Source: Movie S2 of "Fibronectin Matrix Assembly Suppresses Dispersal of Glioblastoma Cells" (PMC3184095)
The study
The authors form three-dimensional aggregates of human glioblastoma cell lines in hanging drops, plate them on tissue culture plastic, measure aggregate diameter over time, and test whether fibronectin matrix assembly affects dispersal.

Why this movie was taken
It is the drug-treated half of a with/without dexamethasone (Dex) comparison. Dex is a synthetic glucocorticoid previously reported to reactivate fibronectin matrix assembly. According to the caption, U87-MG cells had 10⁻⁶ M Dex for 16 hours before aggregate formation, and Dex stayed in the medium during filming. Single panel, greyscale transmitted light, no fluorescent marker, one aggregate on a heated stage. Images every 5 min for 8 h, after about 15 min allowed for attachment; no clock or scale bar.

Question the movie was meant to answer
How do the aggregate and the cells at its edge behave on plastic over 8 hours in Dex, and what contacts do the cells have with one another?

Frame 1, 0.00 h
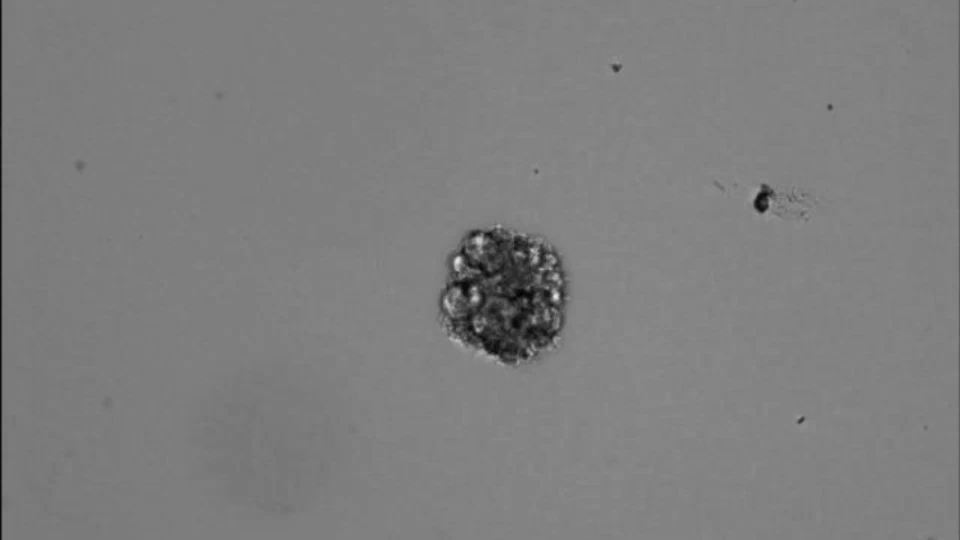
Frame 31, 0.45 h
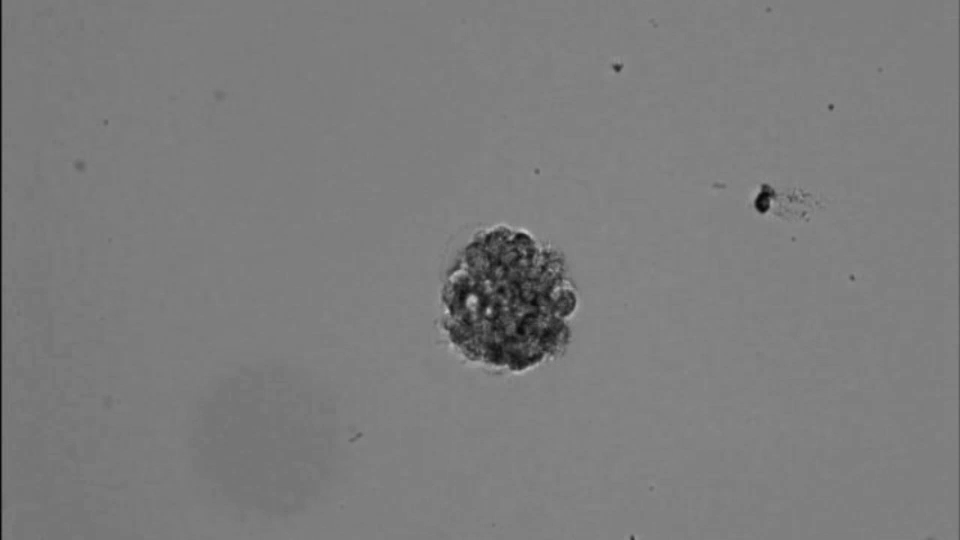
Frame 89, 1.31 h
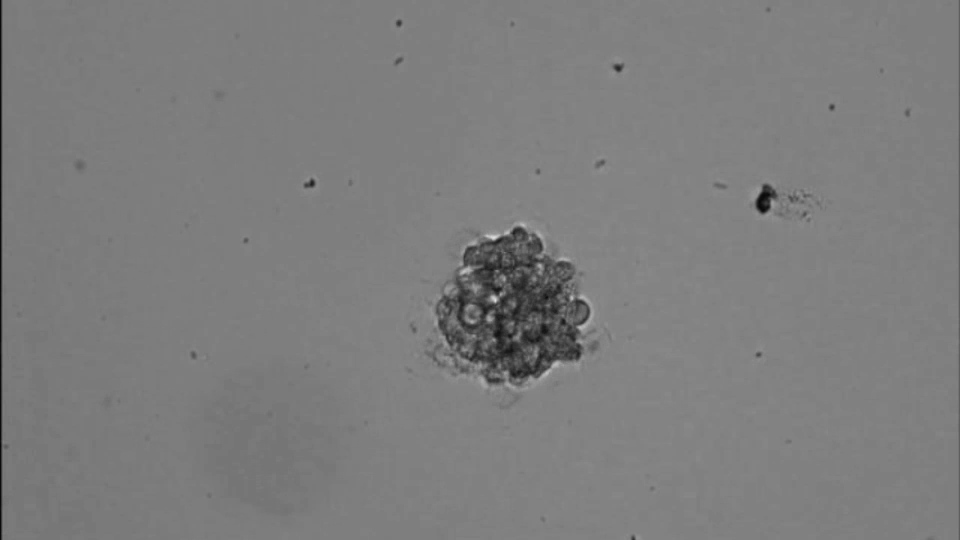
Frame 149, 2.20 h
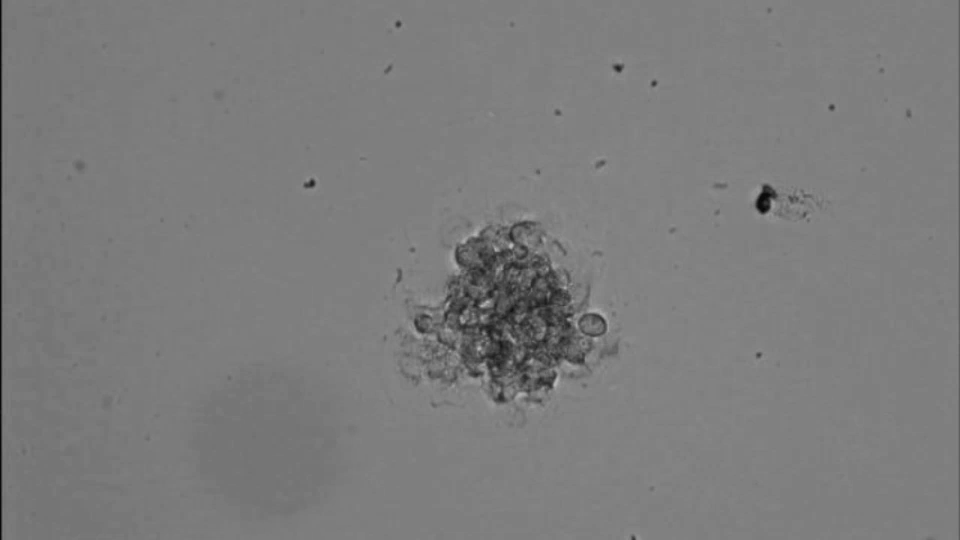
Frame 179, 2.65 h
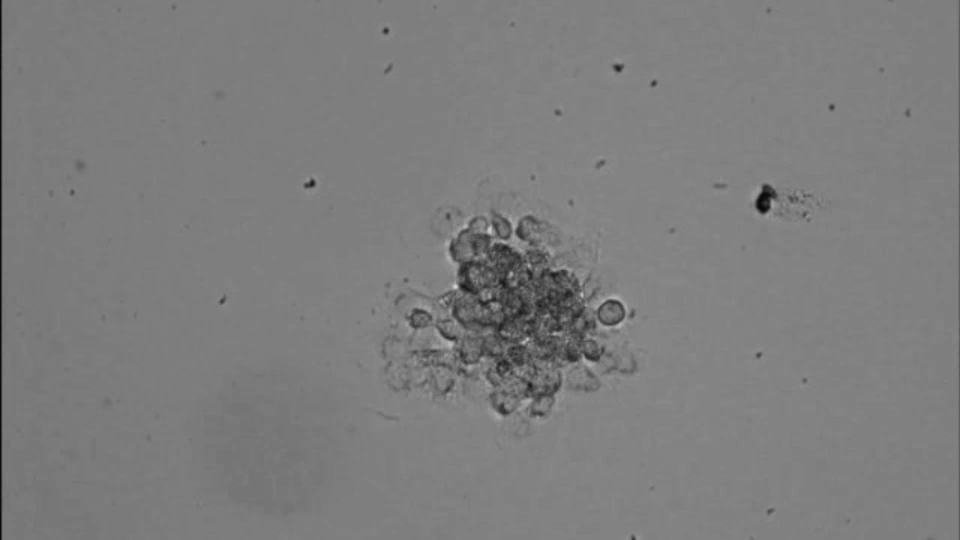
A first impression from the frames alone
A file captioned as dexamethasone-treated shows break-up into lobes, chains and many separate cells. Seen: edge cells leave in lobes and chains, many become separate, and only a small dense core remains at 8 h. Established: Dex has been reported to restore fibronectin matrix assembly, which would favour cohesive dispersal. Inference: the notes report that the companion file spreads as one continuous sheet, while its untreated caption describes single-cell spreading. The two deposited files are therefore probably swapped. If they are not, this aggregate contradicts the expected effect. Neither reading can be settled from one aggregate per condition.

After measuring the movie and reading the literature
Drug and control tumour movies are swapped
The movie captioned as dexamethasone-treated ends on the same field that the paper's own Figure 6B labels as untreated, and the movie captioned as untreated ends on the field labelled as treated, so the two movies are most likely exchanged and there is no sign of an unexpected drug effect.

A clump of glioblastoma cells placed on plastic can spread in two ways: its cells let go and crawl off separately, or they hold together and flatten as one sheet. The paper's claim is that dexamethasone, by restoring fibronectin matrix, moves U87-MG cells from the first way to the second. The movie captioned as dexamethasone-treated shows the first.

No acquisition metadata was available, so the drug itself cannot be read from the pixels. What can be tested is whether captions and figures agree, and they do not.

The observation is real, for one aggregate in each movie. The main aggregate loosens into lobes and chains, leaving a small dense core at 8 h. I count 7-15 detached objects near the end against 0-1 in the other movie, in eight of eight segmentation settings. 'Many separate cells' is a little strong, because most of the skirt is loosely connected. At the strictest setting the outlines are nearly as solid as each other (0.76 and 0.79).

The first reader thought a swap probable but impossible to settle. Figure 6B nearly settles it. In two of two movies, the last field is printed there under the opposite label: the scattering one as untreated, the sheet as dexamethasone. Ten landmarks per pair register to 3.2 and 0.9 px, while random or crossed matchings never came below 51 px. A cruder first fit gave 7-9 px and the same answer.

Speed agrees. Normalised diameter grows at 0.28 per hour in the scattering aggregate and 0.14 in the cohesive one, against printed means of 0.309 untreated and 0.120 with drug. Values shift with threshold, but the order does not. Drift is at most 7 px.

Could the figure be wrong and the captions right? One measurement leans weakly that way: the drug compacts cultures in Figure 5B, yet the sheet-like aggregate starts slightly larger. Cell numbers are unknown. Against it, a third, untreated aggregate in Figure 1A scatters, each caption describes the other file, and a later paper from the group reports the same pattern in primary cells. These share one laboratory's labelling.

The text lists the movies 'with and without Dex' as S1 and S2 respectively, then reverses this in the next sentence. That this slip caused the exchange is inference; an upload error is untested.

The apparent contradiction is therefore most likely a labelling error, and the behaviour is the published untreated behaviour. It matters to anyone reusing the movies and adds no new biology. No correction turned up in two searches. Original metadata would close the doubt.

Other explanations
1. The captions are right and Fig. 6B's labels are the swapped ones. For: no pixel names the treatment; S1's slightly larger start. Against: untreated Fig. 1A scatters; Fig. 6A/C group data have Dex slower; each caption describes the other file; the follow-up repeats single cells untreated, sheet with Dex. All of these share the same group's labelling, so they are not fully independent. About 2%.
2. Captions and figure effect both hold and this aggregate is a true exception to Dex. Against: the identical field is printed as the untreated example. Under 1%.
3. Aggregate size sets the pattern. Starts are 147 and 162 px; Fig. S1 finds no relation of speed to size; it cannot explain identical fields. Under 1%.
4. Focus or contrast makes cells look separate. S1 is softer and could hide gaps, and the solidity gap shrinks at the strictest threshold, but detached objects differ in 8 of 8 settings. Under 1% as the full cause.

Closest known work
PMC3184095 (source, opened): nearest. Prints the same two fields and reports untreated = isolated cells, Dex = connected sheet. What is left as new is only that the deposited movies carry each other's captions.
PMC4540426 (opened, passages): restates the U87-MG result and reports single cells untreated and a sheet with Dex in primary glioblastoma lines at 10^-7 M. Differs in cell source; the swap is not mentioned in the passages read.
PMC5645119, PMC5855794, PMC7243068 (search listing only, not opened): Dex reduces dispersal of primary glioblastoma ex vivo or in vivo.
No correction found in two searches; the journal page could not be checked.

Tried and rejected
A first landmark fit from a coarse view gave rms 7-9 px with one 17-20 px outlier per pair. I re-read points from larger crops, dropped points hard to identify and added others; rms fell to 3.2 and 0.9 px. That selection was after the fact, but the first fit was already far below its own permuted minimum (120 and 44 px). The worst remaining point (8.3 px) is the ill-defined core centre. Pixel correlation with the figure could not be run because figure files are not in the sandbox. Fig. 1A as a still of either movie: rejected by eye, its debris differs. Object counts that included debris were replaced by masked counts. Drift was tested and is too small to matter.

